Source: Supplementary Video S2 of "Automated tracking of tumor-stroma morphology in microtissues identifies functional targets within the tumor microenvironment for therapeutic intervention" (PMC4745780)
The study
The authors grow human prostate cancer cells together with cancer-associated fibroblasts (CAFs) in extracellular matrix gels, film them live for up to several weeks, and build software to measure growth, movement and shape of both cell types.

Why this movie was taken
It illustrates an image-processing step, frame-by-frame alignment, applied before the fibroblasts are segmented and measured. LNCaP tumour cells, seeded as single cells, are seen in phase contrast (grey); PF179T CAFs express GFP (green). No inhibitor is mentioned. The gel (Matrigel, collagen or a mixture) is not stated for this movie. Two unlabelled panels show the same field; probably left is before alignment and right, cropped with a black strip below, is after. Incucyte FLR imaging, generally one image per hour; such co-cultures were filmed for about 14 days, but no clock or scale bar is visible in the frames supplied.

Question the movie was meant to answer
How does the image position behave with and without alignment, and what do the green and grey cells do over time?

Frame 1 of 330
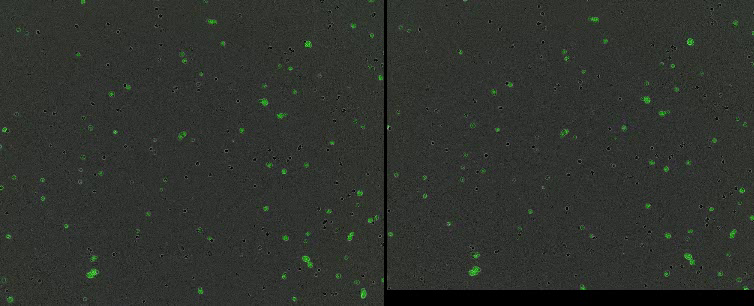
This co-culture rebuilds a small piece of prostate tumour: LNCaP carcinoma cells, seen unlabelled by phase contrast, share a matrix gel with PF179T cancer-associated fibroblasts (CAFs) that express GFP. A closer film of what proves to be the same field is apparently the study's mixed Matrigel and collagen culture, so fibres are present for the CAFs to grip. In other 3D cultures, CAFs restructure collagen gels by actomyosin-driven fibril bundling [PMC12385777], anchoring through integrins and extending actin- and microtubule-supported protrusions. LNCaP cells are weakly migratory and, when single cells survive, tend to proliferate into compact, E-cadherin-joined clusters. The film can follow how each population changes shape, moves and grows, provided that shifts of the whole field are not mistaken for migration, which is why the alignment matters.

At this moment the two populations are still dispersed and have not built any tissue. The CAFs are round, mostly single with a few pairs or small clumps, and none shows a clear long process, as expected of recently detached and embedded cells that have not yet gained traction. Their GFP brightness varies, probably through differences in expression and in depth relative to the focal plane. The small, unlabelled dark or ringed bodies between them are probably single LNCaP cells, though some could be debris; no multicellular tumour spheroid is evident.

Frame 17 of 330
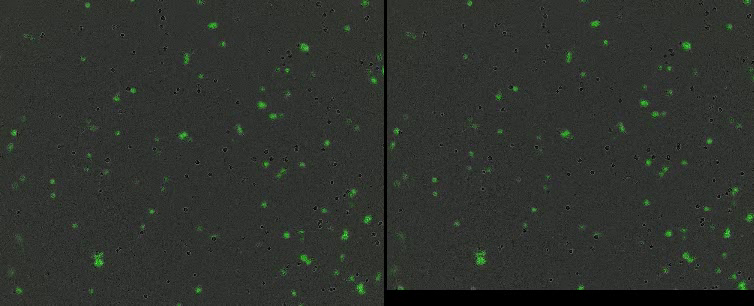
The CAFs are beginning to engage the matrix. Several lose their round outline; near the field centre one becomes ragged, probably because integrin adhesions let actin-driven protrusions hold. To its lower right, another CAF elongates, and a closer film of the same cells shows why: the round cell narrows at its waist over frames 11 to 14 and becomes two joined bodies with fine spikes. This is probably a division, though two overlapping cells drawing apart would look similar. Most other CAFs remain rounded, so traction is uneven. In the lower-left group, a small CAF and the larger clump beneath it close their gap and are in contact by about frame 14.

Even after alignment, the field draws inward by about 4 to 5% across and 3% in height, half of it in the first four frames. Rigid stage drift cannot do that, but CAF actomyosin is an unlikely cause this early: the CAFs are still round, and in the study's Matrigel culture, where CAFs stay round, the field also narrows by about 3%. Passive settling or relaxation of the fresh gel fits better. At the usual hourly rate this spans about 16 hours. Some CAFs also dim and blur, perhaps by leaving focus. The presumed LNCaP cells stay scattered, without visible clusters.

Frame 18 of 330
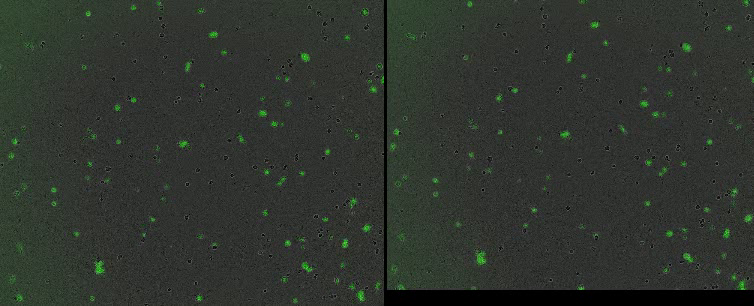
The co-culture itself hardly changes over this interval, probably about an hour. CAFs and presumed LNCaP cells jump downward together by roughly a cell diameter in the unaligned view, keeping nearly the same spacing, whereas after alignment they stay almost in place. Independently crawling cells would not share one direction and distance, so the whole plate or field probably moved. The merged lower-left CAF clump remains together, consistent with a contact that holds for now.

The new haze along the left side is not a wave of CAFs switching on GFP: it covers cell-free gel as well as cells, appears within one frame and has no cell outlines. Uneven illumination or background fluorescence from medium or plate is more likely, and a disturbance such as plate handling could explain both haze and jump. The ragged CAFs noted earlier show no clear further extension; their small outline differences are within image noise, so stable adhesion remains unproven.

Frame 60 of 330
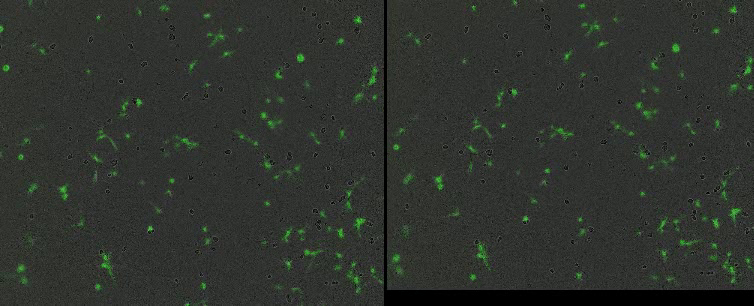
The CAFs are now switching from rounded cells to spread, matrix-engaged fibroblasts, confirming the engagement that was uncertain before. Processes appear first in the lower-right population (short by frame 25, long by 32 to 39), then across the field. They probably combine actin-driven protrusion, microtubule support and integrin anchorage. Some processes bend, shorten or change direction, so the cells keep probing. Several CAFs stay round, perhaps because they lack local anchorage.

The lower-left clump loosens from about frame 39 and extends outward, so its compactness was temporary. Farther left, two round CAFs gradually close their gap, touch by about frame 46, then become irregular.

CAFs near opposite sides still move closer by roughly 5% over some 42 hours at the usual rate. CAF pull may now contribute, but the round CAFs of the Matrigel culture sit in a gel that shrinks by a similar amount, so passive settling may account for most of it. The haze vanishes by frame 25 and flashes back at 48, further evidence against GFP induction. Presumed LNCaP cells remain scattered, with no clear spheroids, but the largest bodies gain nearly half in area, suggesting early growth; sharper focus contributes.

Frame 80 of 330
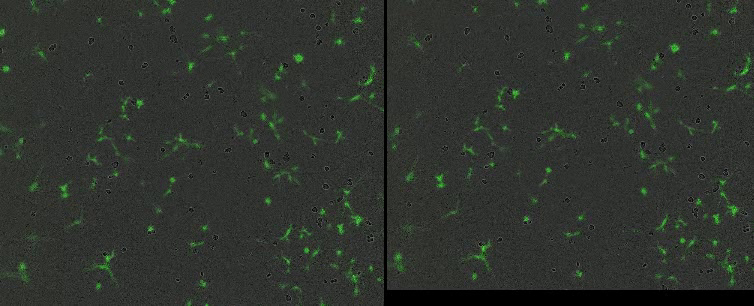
The CAFs are moving from first spreading to branched shapes, extending their reach much more than their cell bodies travel. Near the upper right margin, a star-shaped CAF lengthens along one axis between about frames 63 and 70, and its long process persists to frame 80. Farther inward, another CAF stretches by about frame 70 and keeps that shape. Such persistence suggests that the protrusions have found anchorage, probably through integrins, with actin and microtubules supporting them. The lower-left clump, already loosening, opens into a star with several arms; whether these belong to one cell or several cannot be resolved.

Other CAFs stay round, so spreading remains uneven. Inward displacement between opposite margins is now only about 0.5 to 1%. The field shrinkage therefore slows even as the CAFs branch, as expected if much of it was the gel settling rather than CAF contraction.

The LNCaP cells show no convincing spheroid growth over these roughly 20 hours at the usual rate, and not all survive. Right of the field centre, one ringed body turns ragged from about frame 60; a closer film of the same cell shows it bleb and break into granules by 62 to 64 and stay as debris, probably apoptosis.

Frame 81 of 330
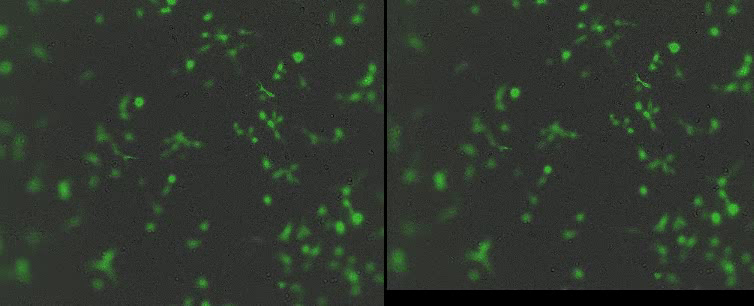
The co-culture probably does not change in any real way here; instead, a focus shift shows that its CAFs occupy different depths in the gel. Nearly all the spread CAFs seem to swell and lose their fine arms in one step, and the presumed LNCaP cells almost vanish, yet cell positions barely change. Retraction by actomyosin or loss of adhesion would be unlikely to strike every CAF within one frame, or to erase the outlines of unlabelled cells too.

The best evidence is a CAF in the upper part of the right-hand population: a dim, diffuse patch before, it is now a crisp, forked cell with thin processes. It probably lies at a different depth and was already branched. This strengthens the earlier suggestion that depth contributes to uneven GFP brightness, and it means some CAFs I called round may only have been out of focus. The blur should therefore not be read as CAF rounding or growth, nor the fading as LNCaP death.

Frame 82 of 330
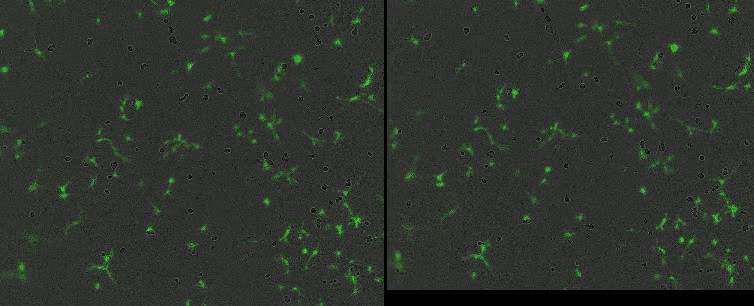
The CAFs have kept their spread, branched shapes: their arms return all at once, with cell bodies almost where they were. Regrowing so many processes in about an hour, each in its old position, is implausible, so this supports the earlier reading that only the focal plane moved. The reverse test agrees: the forked CAF in the upper right-hand population, crisp a frame ago, is again a diffuse patch, which fits a cell at another depth.

In the lower-right population, swollen blobs resolve into ragged, armed CAFs, one joined to its neighbour by a thin process. Whether that is true contact or overlap cannot be told. A few small CAFs stay compact even with sharp neighbours, so some may be truly unspread.

The presumed LNCaP cells reappear together as dark, ringed bodies, so they had not died. Their shared focus suggests that many lie in a similar layer. Most are single or in small groups, still without clear spheroids.

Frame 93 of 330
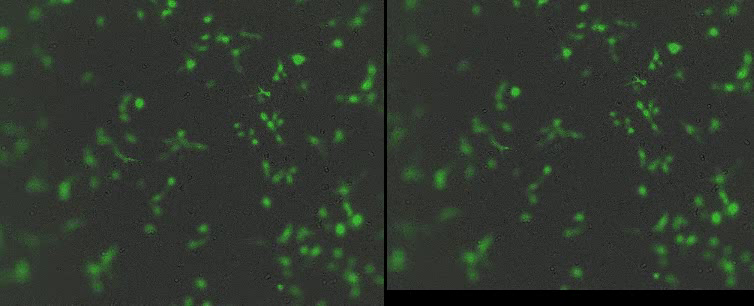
The CAFs keep adjusting their arms rather than relocating, while LNCaP cells now visibly multiply. To the right of the field centre, a single round LNCaP cell at frame 86 becomes two ringed bodies side by side by 87 to 88, and the pair lasts to 92; a closer film of the same cell confirms the split. The daughters stay attached, probably by E-cadherin, which is how a single cell can found a colony.

In the upper-middle population, a CAF with two arms draws its mass into one long, curved arm by about frame 86 and keeps it through 92. The lower-left star draws some of its arms closer together by about frame 89. Such turnover probably reflects actin-driven extension at new integrin anchorages, with actomyosin retracting others.

The swelling at frames 85 and 93 is not CAF rounding: the forked CAF in the upper right-hand population, diffuse between, is crisp at both in the same place, so it has stayed branched at another depth. Left of centre, one elongated CAF has a sharp lower tip but a blurred body, suggesting that it spans depths within the gel. CAFs near the left edge blur most, so the gel may be tilted or the cells there may lie farther from this plane. The LNCaP bodies fade with the focus and are not lost.

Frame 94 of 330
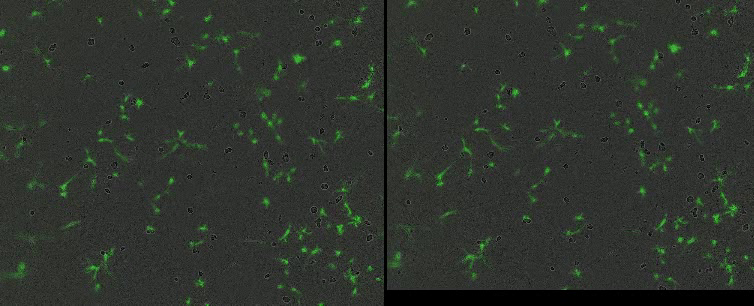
The CAFs have kept their branched, anchored shapes through the focus shift; no real remodelling is evident in this single interval, usually about an hour. Bright blobs in the lower-right population resolve again into ragged, armed cells almost in place, while the forked CAF to the upper left of that population fades to a diffuse patch. This repeated reversal supports stable differences in depth rather than repeated retraction and regrowth of arms.

The small CAFs just below the forked cell stay soft and compact in both focal planes. They may lie between those planes, so their roundness does not prove that they are unspread. CAFs toward the left edge sharpen unevenly, which fits a tilted gel or scattered depths.

The LNCaP cells return as dark, ringed bodies, some paired or lobed. At least one of these pairs is recent: the cell seen to split before the blur is back as two attached daughters. Others could be divisions or cells lying side by side, and no clear spheroid has formed.

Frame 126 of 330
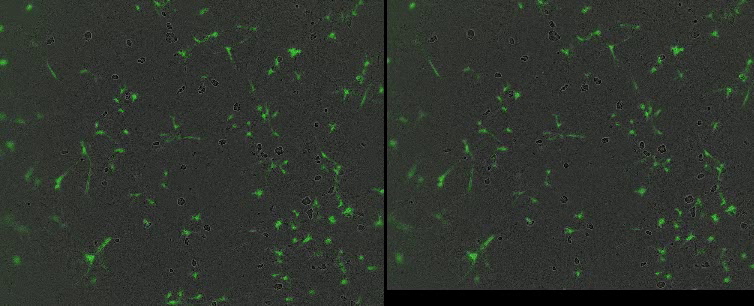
The CAFs now begin to move through the gel as well as reach into it. In the right-hand population, one CAF touches or overlaps its neighbour through long processes from about frame 99 to 114. It then pulls away as a spindle, trailing a thin tail, and meets the top of a CAF chain below by about frames 118 to 126. Its neighbour stays put after alignment, so this journey of about three body lengths is true migration. It probably reflects protrusion and adhesion at the front with actomyosin retraction behind; aligned matrix could guide it.

The lower-left star becomes polarised, with one thick arm dominating from about frame 110. Near the upper left, a short, branched CAF becomes a straight spindle by frame 115. The small CAFs below the forked cell sharpen at 121 to 126 but remain compact, with fine processes.

The LNCaP cells continue to multiply: just below the pair that formed earlier, a large round cell pinches into two lobes by frames 95 to 97, and the largest bodies gain more than half in area by 126. The field, almost unchanged since frame 80, draws in by another 1 to 2%, beginning at 115 to 116 as the left-side haze returns. That haze again ignores cell outlines; a medium change or plate handling could link the two.

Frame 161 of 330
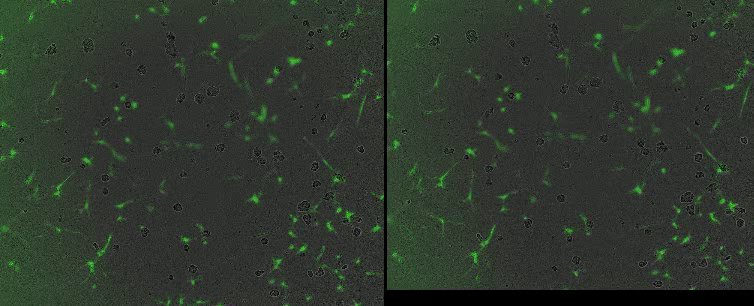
The LNCaP cells are now building multicellular colonies. Bodies that were small and ringed at frame 126, including two near the upper left, are broader, lobed and granular by frame 161. Proliferation with daughters held together, probably by E-cadherin, explains this well, since two cells were seen to split earlier. A focus change from about frames 134 to 142 dims the outlines, but the colonies are somewhat broader after it than before, so focus alone does not account for the increase. Individual divisions inside the colonies cannot be resolved.

After that change the left-hand CAFs are sharp and the upper-middle ones blurred, supporting a tilted gel or scattered depths. Left-edge CAFs that looked like round patches now show long, thin processes. One CAF left of centre keeps its straight process aimed at a neighbour, suggesting stable anchorage, while another to its right goes from spindle to arch to a short, branched form.

The lower-left star narrows at its waist and seems to part by frames 149 to 161, so the “dominant arm” I described was probably a second CAF. The returning left-side haze still covers cell-free gel. The field narrows by only about 1%.

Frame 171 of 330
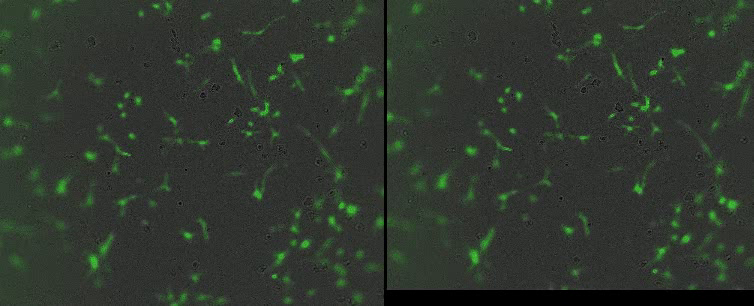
The CAFs keep probing the matrix from nearly fixed positions, and the largest change comes from a new focal plane. Right of centre, the long, curved process that stands out at frame 171 is not new growth: a GFP-only film of the same cells already shows it at 161, so it probably lay outside the earlier plane here. What that CAF does add is a short second process beside the first by about 168, probably actin-driven and still seeking anchorage. Near the bottom centre, another elongated CAF changes little.

At frame 171, CAFs near the left edge and in the lower-right population swell, while those in the upper middle resolve into spindles and branched cells. A weaker version of this exchange occurs at frame 163 and reverses by 164 to 166. Both sides blurring while the middle sharpens makes a simple tilt less likely; a curved gel or mixed depths fit better.

The lobed LNCaP bodies persist until 169, supporting colonies without clear further growth. Their fading, least complete in the upper middle, is not cell loss. The lower-left CAFs remain two bodies.

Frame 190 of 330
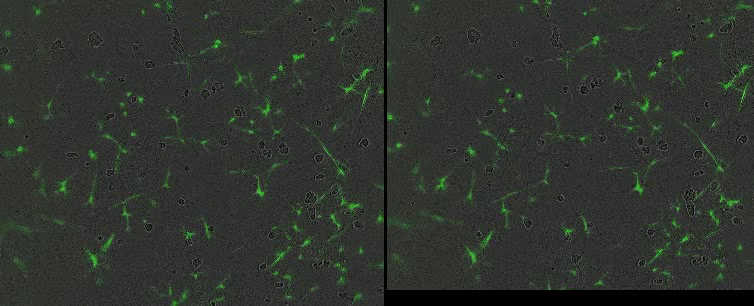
The CAFs keep swapping arms from nearly fixed positions while the LNCaP colonies stay put among them. By frame 174 the swollen CAFs are again slender and the LNCaP bodies are back in place, so frame 171 was a focus change. In the upper middle, a spindle-shaped CAF shortens into a branched star by about 181. Left of centre, a CAF lengthens its downward arm stepwise from 174 to 184 and keeps it. Its right-hand neighbour already holds a thin process against it at 174; by 184 to 190 that process slides past the contact and reaches well beyond. This is probably one cell extending along its own process, with cytoplasm following, rather than a new cell arriving. Local adhesion turnover, with actin-driven extension and actomyosin retraction, probably drives this reshaping.

The LNCaP colonies are lobed with crisp edges by 184 to 190, most clearly in the lower right, where CAFs lie between them. They look larger, but sharper focus contributes, and divisions inside them cannot be resolved. The haze fades while CAF fluorescence persists.

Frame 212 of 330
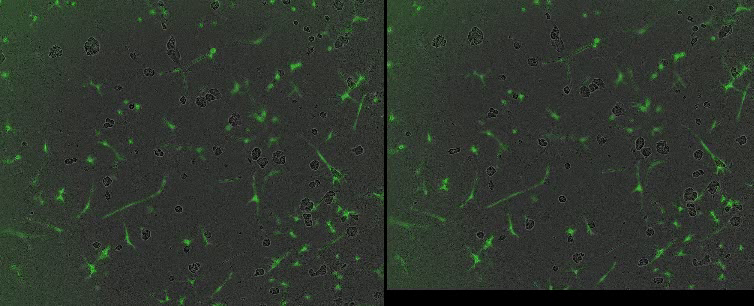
The CAFs are now alternating between reshaping and real travel. In the left-hand population, one branched CAF stretches into a straight spindle by frame 197, forks again at 201, then shortens by 205 and continues down past its stationary left-edge neighbour. Its path persists after alignment, so this is migration, probably through repeated protrusion, adhesion and actomyosin retraction of the rear. Nearby, the CAF that had long held a straight process toward a neighbour draws it in between about 190 and 201 and becomes a compact star, so even a persistent anchorage is given up.

Left of centre, the CAF that pushed its thin process past its neighbour fills it progressively and becomes long and slender by 205 to 212, as its upper connection fades. The neighbour below withdraws its fork and becomes a separate spindle. This favours a cell shifting its cytoplasm along its own process over a depth change alone; whether aligned matrix guides it is a guess.

Several LNCaP colonies are broader and more lobed than at 190, which supports continued proliferation, although the focus change at 212 exaggerates this and no division is resolved. That change also softens many upper-middle CAFs, so their apparent loss of arms is not retraction. The left-side haze returns with it.

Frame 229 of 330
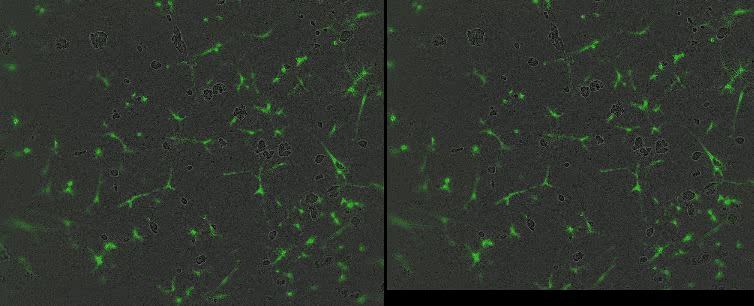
The long CAF left of centre, which filled the track earlier, now switches from extending to branching and partial withdrawal. A side process buds near its lower end by frame 215, is distinct at 218 and persists to 229, while the tip beyond it draws back; the far end becomes forked. Because the branch lasts, it has probably found integrin anchorage, while actomyosin retracts the less secure tip. The spindle below shortens from both ends into a compact wedge by 221, and the upper CAF of the lower-left pair loses its taper and becomes lobed. Neither travels far after alignment, so this is reshaping.

Upper-middle CAFs regain sharp arms together by 218, supporting the view that their loss at 212 was defocus. Near the centre, a thin process seems to reach the star-shaped CAF by 229, though contact or overlap cannot be separated.

LNCaP colonies stay in place but lose contrast with the focus change, so further growth cannot be judged. The haze fades while CAF GFP persists.

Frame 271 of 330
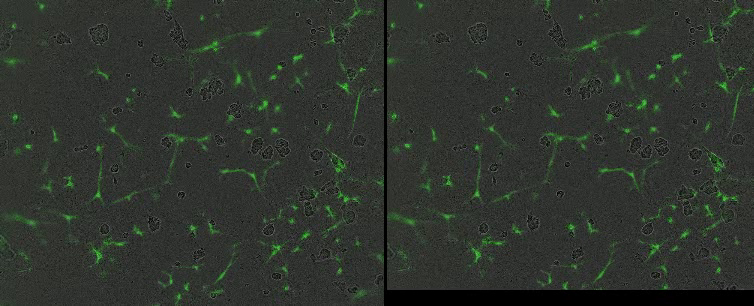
The CAFs are linking into longer, end-to-end strands while the LNCaP colonies between them enlarge. In the upper middle, one CAF lengthens toward its neighbour from about frame 243, and by 250 to 271 they look nearly continuous. Left of centre, a CAF with a forked, wedge-like foot sends up a process that reaches, or overlaps, the rounder cell above. The long CAF beside it thickens its upward process, which meets a horizontal CAF by about 250 to 271 as its older lower portion thins. It is probably redirecting cytoplasm into a better-anchored arm. Fusion or stable junctions cannot be inferred.

Near the centre, the star-shaped CAF draws up its lower body by 243, and its sideways arm thickens after joining, or overlapping, the slender spindle beside it. Its arm toward the LNCaP colonies thins and dims from about 264. A GFP-only film of the same cell still shows a faint arm there at 271, so depth contributes and full retraction is not established.

Several LNCaP colonies become broader, rounder and more granular over successive frames. That gradual course supports proliferation better than a single focus step, although individual divisions are not resolved. The field meanwhile narrows by about 2%, consistent with slow gel compaction.

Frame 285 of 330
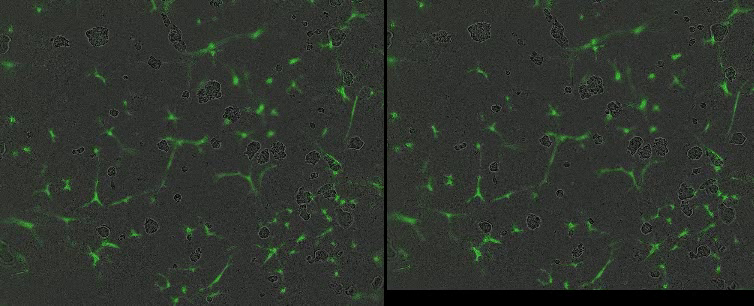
The LNCaP colonies keep growing and pressing against one another. In the upper middle, two adjoining lobed colonies already in contact broaden against each other, yet a notch still marks their boundary at frame 285, so they are touching rather than merged. Proliferation may be pushing them together, while E-cadherin contacts could form across the boundary; no division is resolved. The three colonies nearby crowd together but also keep visible boundaries.

Just beyond the adjoining pair, one small, round CAF loses nearly all its GFP signal between frames 275 and 276, and it does not return. Its neighbours stay bright in the same place, so neither a general focus change nor bleaching explains it. Death with membrane rupture and leakage of GFP is plausible at this speed, and a small ringed body stays where the cell was. The cell could instead have left this depth.

Left of centre, the wedge-footed CAF's upward process dims from about 278. A GFP-only film of the same cell shows it unbroken up to the rounder cell throughout, so this is a change of focus rather than a retraction, and the apparent link holds. The upper-middle strand persists.

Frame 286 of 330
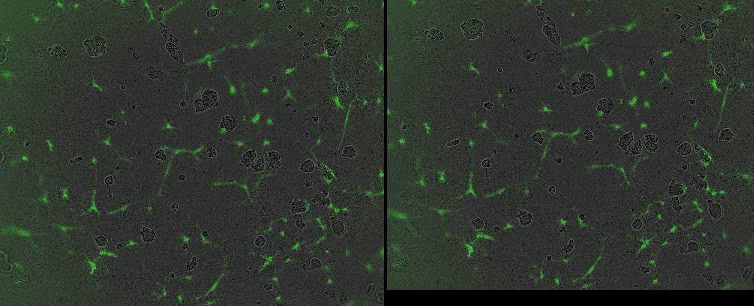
The co-culture is probably doing little of its own here; it is being displaced and refocused. CAFs and LNCaP colonies jump together, as passive cargo in a disturbed plate or gel would, since neither cell type could crawl in unison. Alignment misjudges this event: it turns a mainly downward shift of about one rounded-cell diameter into a sideways and slightly upward step of similar size, so that step is not CAF migration.

The step is uneven, and cells near opposite margins end up closer by about 1.2% across and 0.7% in height. Rigid drift cannot do that. Gel slipping or recoiling under CAF-generated tension is possible, but so is optical distortion, and slow actomyosin compaction would not be expected to act so abruptly. Smaller inward steps came with earlier haze events, which points to plate handling or a medium change as the trigger.

Many CAF arms dim together, including the wedge-footed CAF's upward process, so this fading is defocus rather than retraction. LNCaP colonies keep their outlines, and the adjoining upper-middle pair stays in contact with its notch still visible. The left-side haze again covers cell-free gel.

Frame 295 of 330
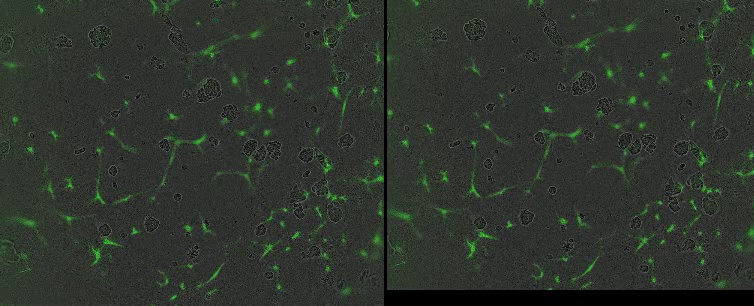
The field is drawing in again while several CAFs extend and fill their processes. Before and after alignment alike, cells and LNCaP colonies move about 2% closer across the field and 1% in height, spread gradually over frames 286 to 295. Compaction by CAF actomyosin is plausible, because at this late stage the study's Matrigel culture, with its rounded CAFs, is expanding and its collagen culture is nearly steady. Gel settling after the disturbance could contribute.

A GFP-only film of the same cells shows the CAFs reaching farther. Near the bottom centre, a branched CAF's arm and an oblique process close their gap by about 292 to 295 to form one long, thin line. The central star-shaped CAF draws a downward arm out toward the CAF chain below over 285 to 295. Both probably combine actin-driven extension with cytoplasm flowing into a held process. Left of centre, the wedge-footed CAF's upward process is clear again from 287 and still reaches the rounder cell at 295, as expected if only the focus had changed.

In the upper middle, the notch between the two adjoining LNCaP colonies becomes shallower from about 290, so they are beginning to merge, probably through E-cadherin contacts and surface tension. The three neighbouring colonies keep their boundaries.

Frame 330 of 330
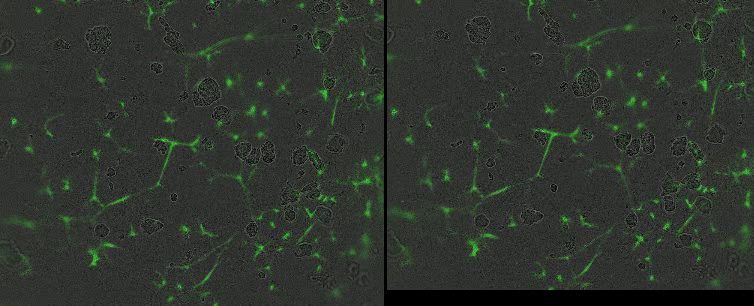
The CAFs now form longer strands, and the gel keeps tightening. They are still far from one network: about a hundred separate CAF outlines remain, and the largest connected strand holds only about a tenth of the fluorescent area. Left of centre, the long CAF brightens, shortens and straightens its lower limb, which stays linked by a thin, beaded thread to the spindle leading toward the wedge-footed CAF. The wedge's upward process thins but persists, so strands are being rebalanced, probably by actomyosin pull and adhesion turnover. The central star-shaped CAF's downward arm meets, or overlaps, the CAF chain below by about frames 301 to 313, while its sideways arm dims but persists and branches at its end. Near the bottom centre, the very long, thin line thickens over 304 to 330 and extends beyond its earlier tip.

LNCaP colonies on opposite sides move about 3% closer across the field and 1% in height, in the aligned view too, so stage drift is excluded and continued CAF-driven compaction is plausible. The two adjoining upper-middle LNCaP colonies lose the notch between them by about 312 and become one round, smooth-edged mass, as E-cadherin adhesion and cortical tension could explain; the neighbouring three stay distinct. On the right, GFP speckles persist along one elongated body pressed against a colony, perhaps a CAF wrapping or overlying tumour cells. No division is resolved.

